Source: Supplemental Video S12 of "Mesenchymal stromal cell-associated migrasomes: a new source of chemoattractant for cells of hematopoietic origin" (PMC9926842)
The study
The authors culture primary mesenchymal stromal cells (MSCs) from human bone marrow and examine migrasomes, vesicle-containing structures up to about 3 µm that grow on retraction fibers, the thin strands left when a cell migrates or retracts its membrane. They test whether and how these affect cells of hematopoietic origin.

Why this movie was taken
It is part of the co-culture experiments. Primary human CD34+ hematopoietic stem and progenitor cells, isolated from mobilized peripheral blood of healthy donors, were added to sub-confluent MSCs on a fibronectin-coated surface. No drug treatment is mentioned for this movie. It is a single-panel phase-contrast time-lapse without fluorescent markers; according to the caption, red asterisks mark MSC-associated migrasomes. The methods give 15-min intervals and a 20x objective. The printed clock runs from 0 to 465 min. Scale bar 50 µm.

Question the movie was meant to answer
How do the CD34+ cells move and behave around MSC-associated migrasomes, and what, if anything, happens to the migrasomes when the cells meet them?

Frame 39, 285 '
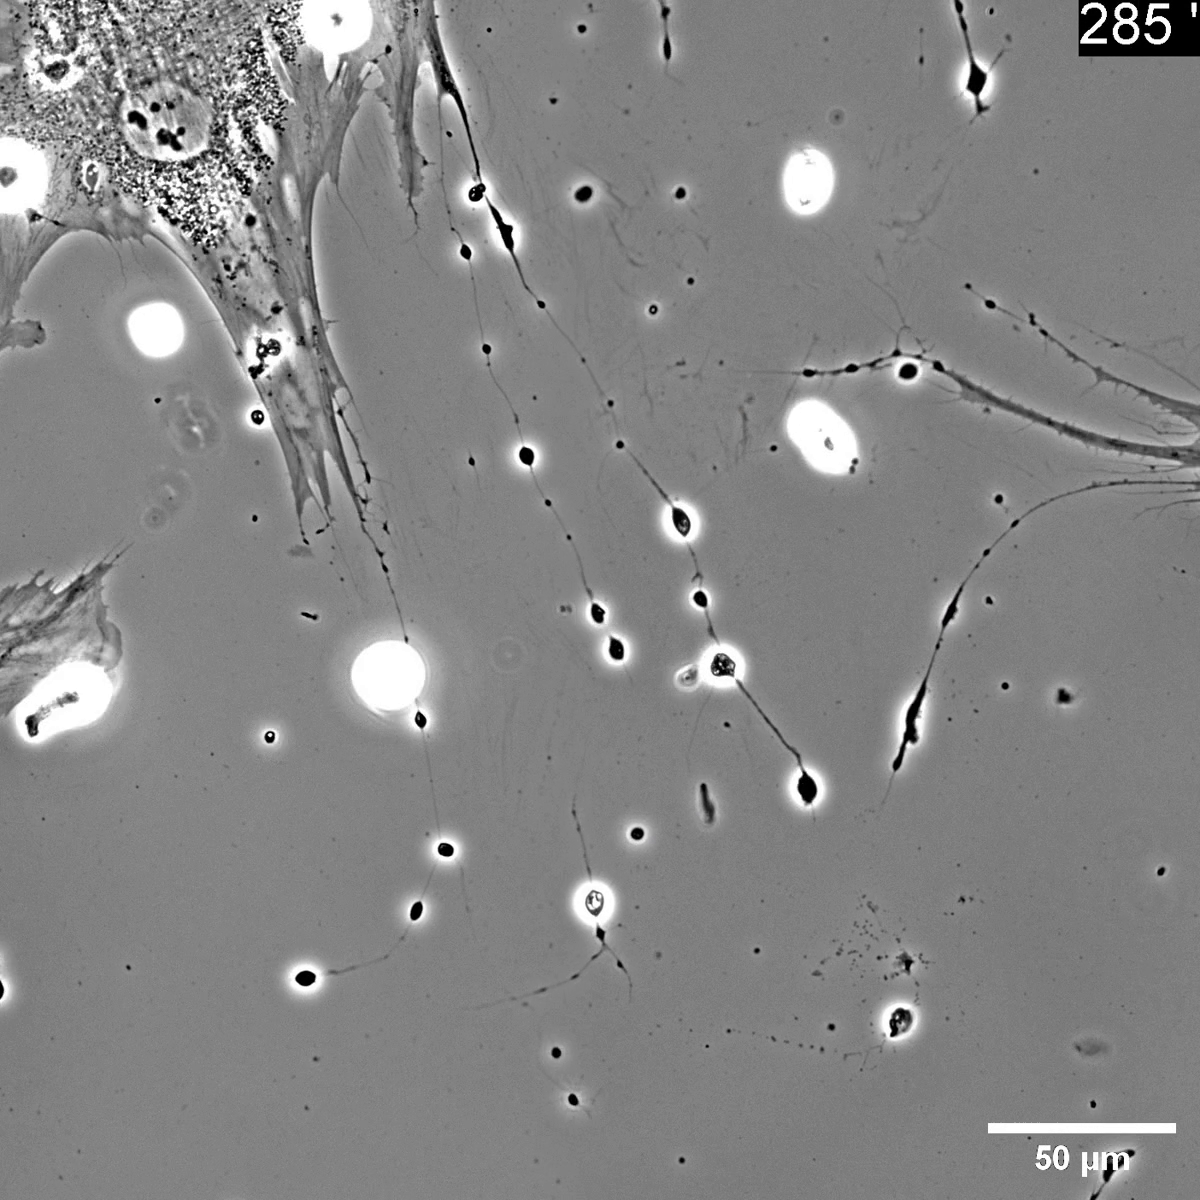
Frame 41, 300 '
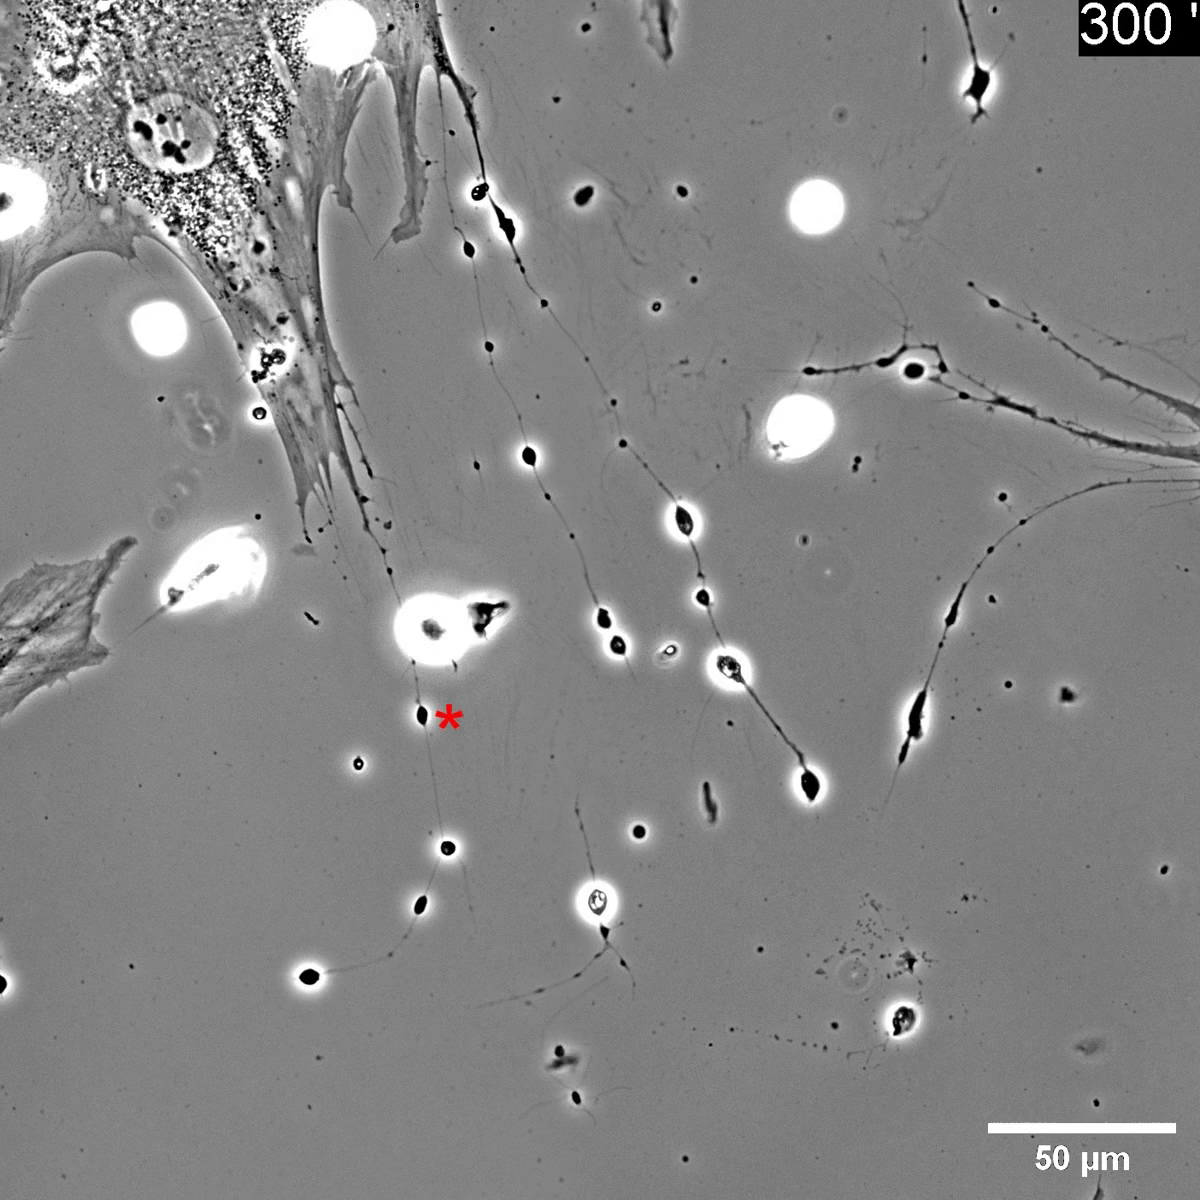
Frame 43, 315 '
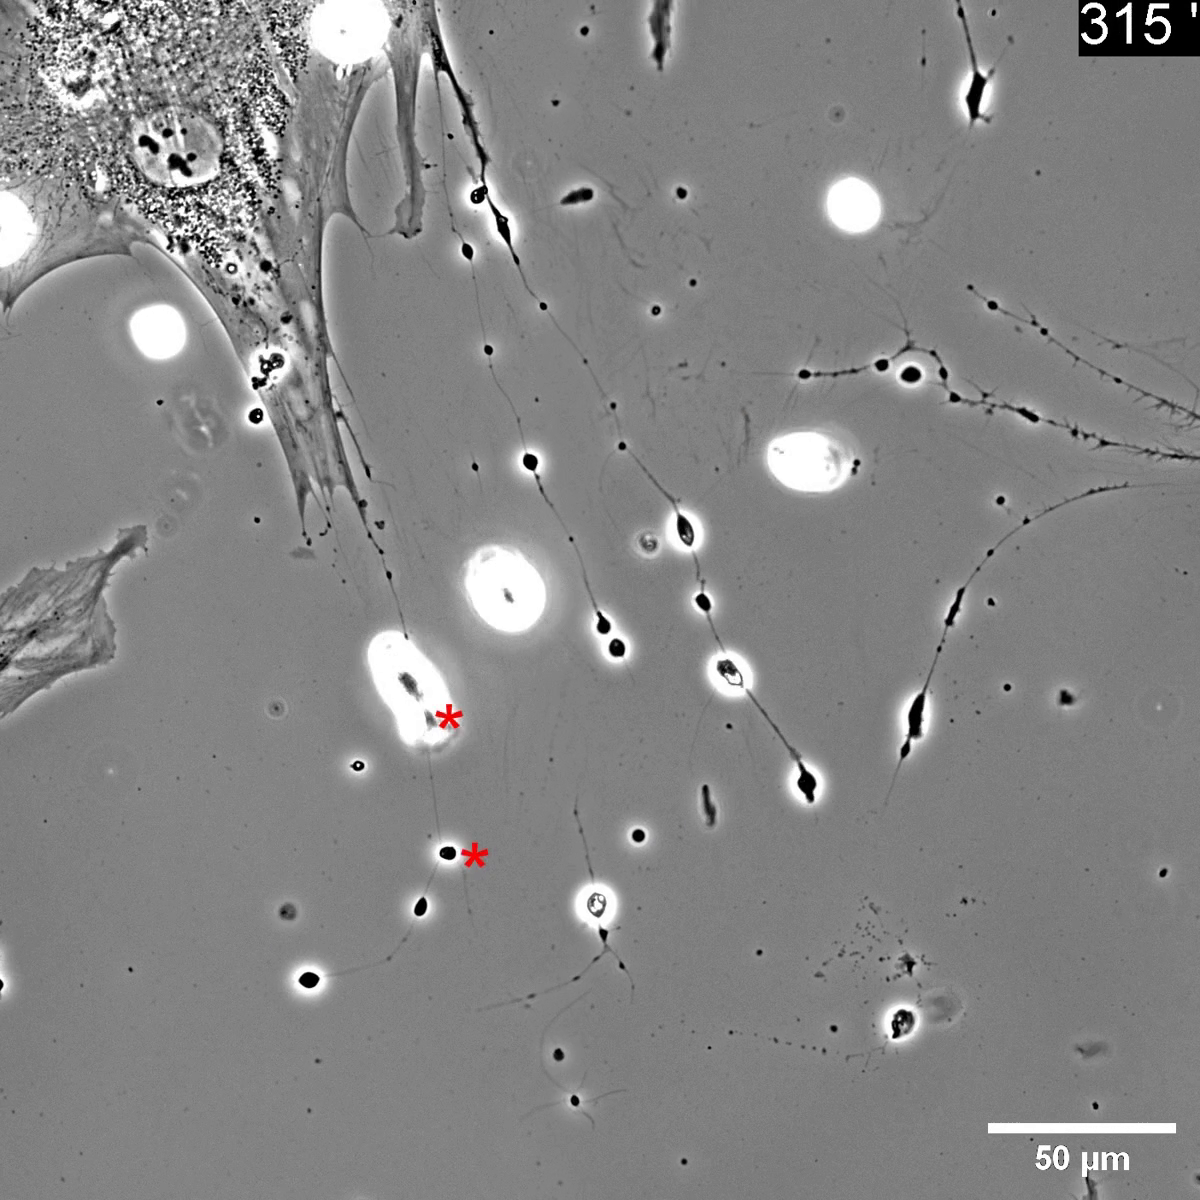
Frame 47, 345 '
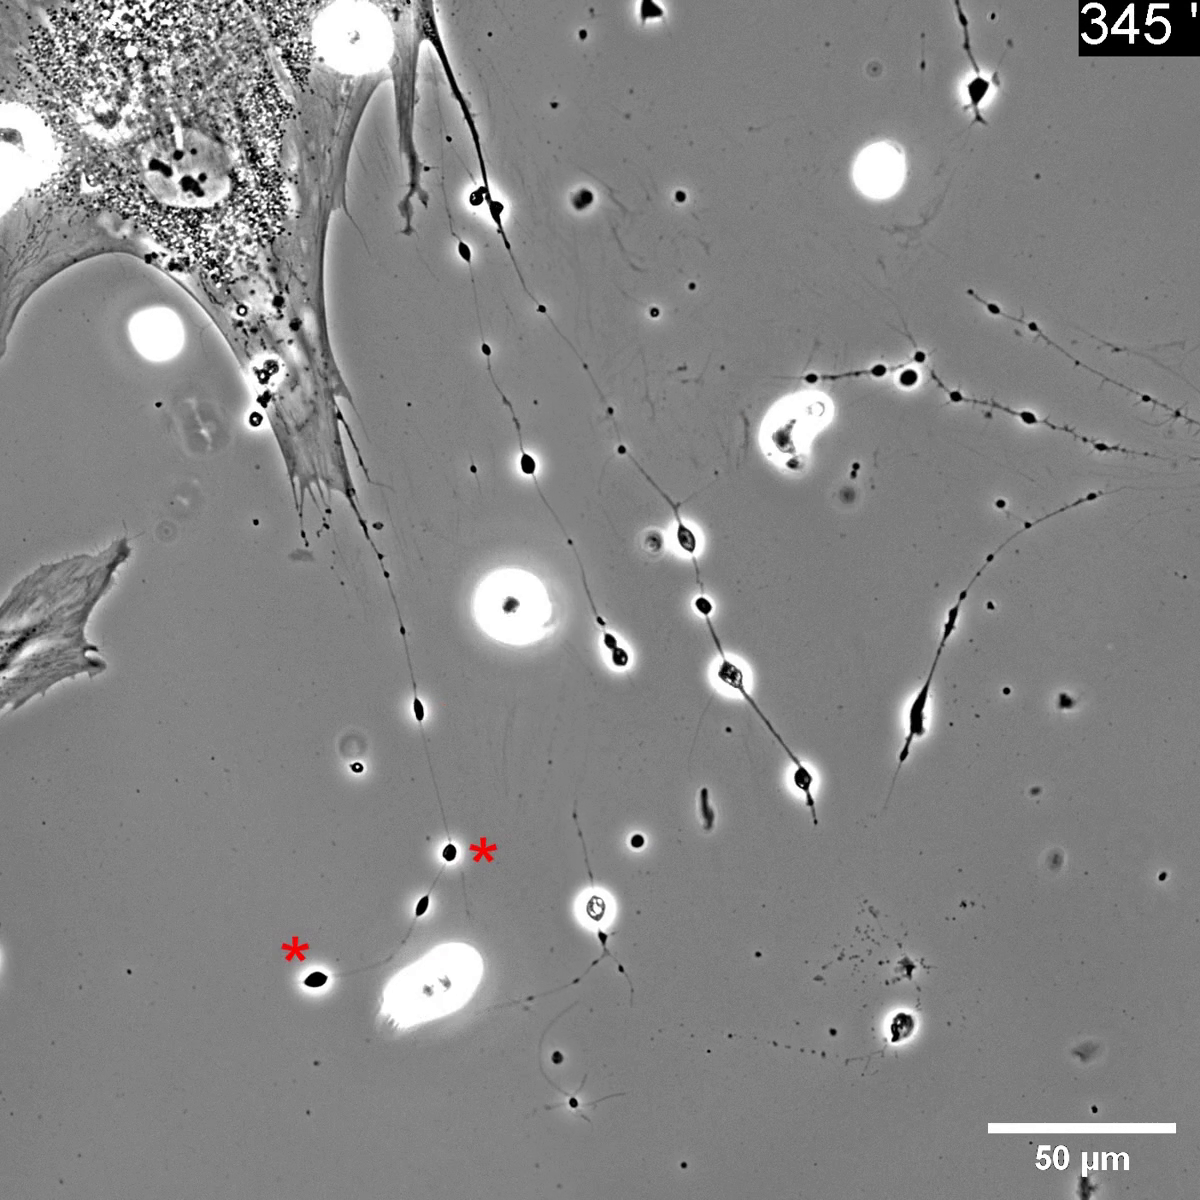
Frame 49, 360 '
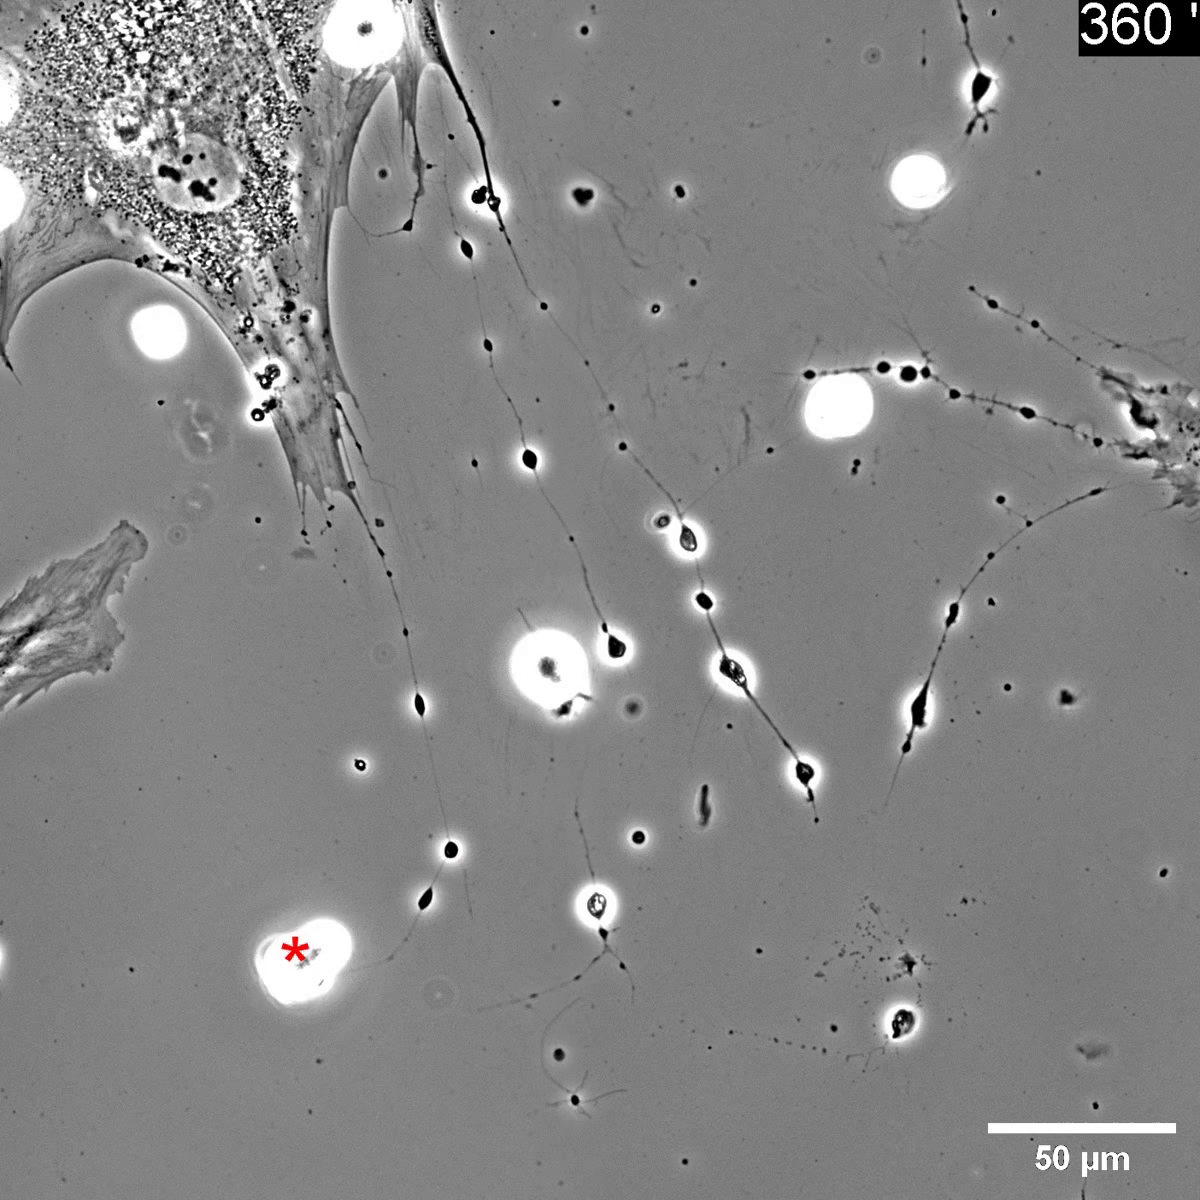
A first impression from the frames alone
A small ringed body stays between two strands for about 180 min while other loose bodies drift away. Seen: at 285 min a small pale, ringed body abuts the long strand's textured swelling. A similar body is then present at nearly every time point to 465 min, moving up and down a corridor roughly 50 µm long and 15 µm wide along the strands, sometimes sharp and sometimes blurred. Other loose bodies travel about 40 µm or more per interval and leave. Inference: it may be one body tethered by a fiber too thin to resolve, for example a detached migrasome or shed vacuole swinging above the substrate. That would be an intermediate between a fixed and a released migrasome, and progenitors could pick it up. It may have been shed by the textured swelling or arrived from elsewhere, since a similar loose body lies to the side at 270 min. The notes do not follow it after 285 min.

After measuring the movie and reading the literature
A loose speck lingers beside a cell strand
One loose ringed speck about 3 µm wide stayed beside a stromal-cell strand for at least about 150 minutes, moving mostly up and down the picture; nothing shows that a thread holds it, and other loose specks away from the strand move along the same direction.

Stromal cells leave thin strands bearing swellings (migrasomes), which can come free when fibers break. The first reader saw one ringed body stay between two strands for three hours and proposed an invisible thread. Whether a thread exists cannot be tested in this unlabelled movie at 15-min steps.

The lingering body is real, for one body. Every time point is stored twice, leaving 13 independent views from 285 to 465 min; a ringed body is in the gap in 13 of 13, against 1 of 19 earlier. Sharp views give a 3 µm ring, several views a side lobe. A 30 µm jump between 300 and 315 min is the weak link; all other steps are 5-18 µm. I take 150 min as well supported, 180 min as likely.

The contrast with other loose bodies is weaker than claimed: one lingered in open space over four time points and another settled.

How does it move? Its range along the strand is ordinary for a walker of its step size, but simple free diffusion in all directions does not fit: steps are far larger along the strand than across (P=0.0012; 0.024 without the weak link). A fixed anchor fits no better: a 25.7 µm tether gives such a track in at most 0.4% of runs, and no thread appears in filtered images that show thin fibers. Contact sliding is contradicted, since the body's centre is 5-19 µm from the long strand. Barrier strands fit only if the channel is about 12 µm wide, but the gap is 25-30 µm.

The strand runs 15 degrees from image vertical, and the body's steps 11 degrees. Loose bodies with no strand to follow also move mostly vertically: body B here (three steps only) and three of three measured in S11, across diagonal fibers. So to-and-fro medium movement plus random motion is my favoured cause, at about even odds. It is inferred, and it does not by itself explain why the body came back or why its sideways travel stays so small; a weak or sliding hold remains possible.

Origin is open: it touches a swelling at 285 min, but a similar body lay about 36 µm off at 270 min. CD34+ cells passed at 420-435 min and a matching body was still there, in line with the paper's no-uptake statement.

No repeat was found in 4 movies. The paper's text and legends read do not mention it; the Fig. S8 image would not open. Tethered and moving large vesicles are known on neurites. Low interest without faster, labelled imaging.

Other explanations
1. Sideways restraint by the two strands as barriers (about 13%). For: a channel 12 µm wide reproduces the anisotropy (P=0.07-0.33). Against: the gap is about 25-30 µm wide; free motion across 22-26 µm gives the observed 12 µm range in 0-3% of runs and the step ratio in 0.5-4.5% over 13 points, or 6-23% over 315-465 min.
2. Held to the strand by a sliding link, weak adhesion or unseen parallel fibers (about 17%). For: flat sideways MSD, elongated range parallel to the strand, always on one side of it; large vesicles slide on neurites (PMC8275823). Against: its centre is 4.9-18.8 µm from the long strand and nearer the neighbouring strand at 285-range points such as 300 and 435 min, so it is not sliding in contact; any link must be long and was not seen.
3. Fixed-point thread, as the reader proposed (about 7%). For: stays and returns. Against: needs 25.7 µm reach; motion within such a disc gives so elongated a track in <=0.3% of runs and such a step ratio in 0.2-0.4%; no thread in filtered images that do show thin fibers and another ringed body's tail. A sub-resolution thread is not excluded.
4. A succession of particles (about 10% for the 285-300 to 315 min link; about 3% for 315-465 min). Against: 13/13 occupancy versus 1/19 and the repeated ring-plus-lobe look.
5. Stage drift or focus artefact making the body appear to stay (about 1%): frame shifts, mostly <=5 px and at most about 12 px, were removed.
Origin: it touches the textured swelling at 285 min, but a similar loose body was about 36 µm away at 270 min; shed or arrived cannot be told.

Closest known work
Nearest opened: PMC8275823 (passages): large astrocyte vesicles on neurites, some in Brownian motion restrained by a tether (mean radial displacement 1.8 µm), others moving along neurites. Same: a large vesicle restrained at or moving along a process. Differs: stromal-cell strands, a range of tens of µm, no contact with the strand, and no shown link; what is left as new is one unexplained lingering body. PMC9926842 (source, opened): free and detaching migrasomes, none tracked as loose bodies. PMC7617726 (passages): migrasomes left after fibers degrade and can circulate; no swinging intermediate in the passages read. PMC7693753 (passages): vesicles from cleaved filopodial tips; no lingering body in the passages read. PMC12712889 (not opened, abstract only): tetherin retains exosomes and reportedly midbody remnants.

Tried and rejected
My first reading, a free walker needing nothing else, is withdrawn: isotropic free diffusion is disfavoured (P=0.0012, or 0.024 without the insecure first link). Strands as simple barriers fit poorly at the measured gap width. Fixed-anchor tether fits poorly. Sliding in contact is contradicted by distances. Automatic detection of loose bodies gave mostly false hits and was dropped. Thread search found none. Fig. S8 image not viewable.

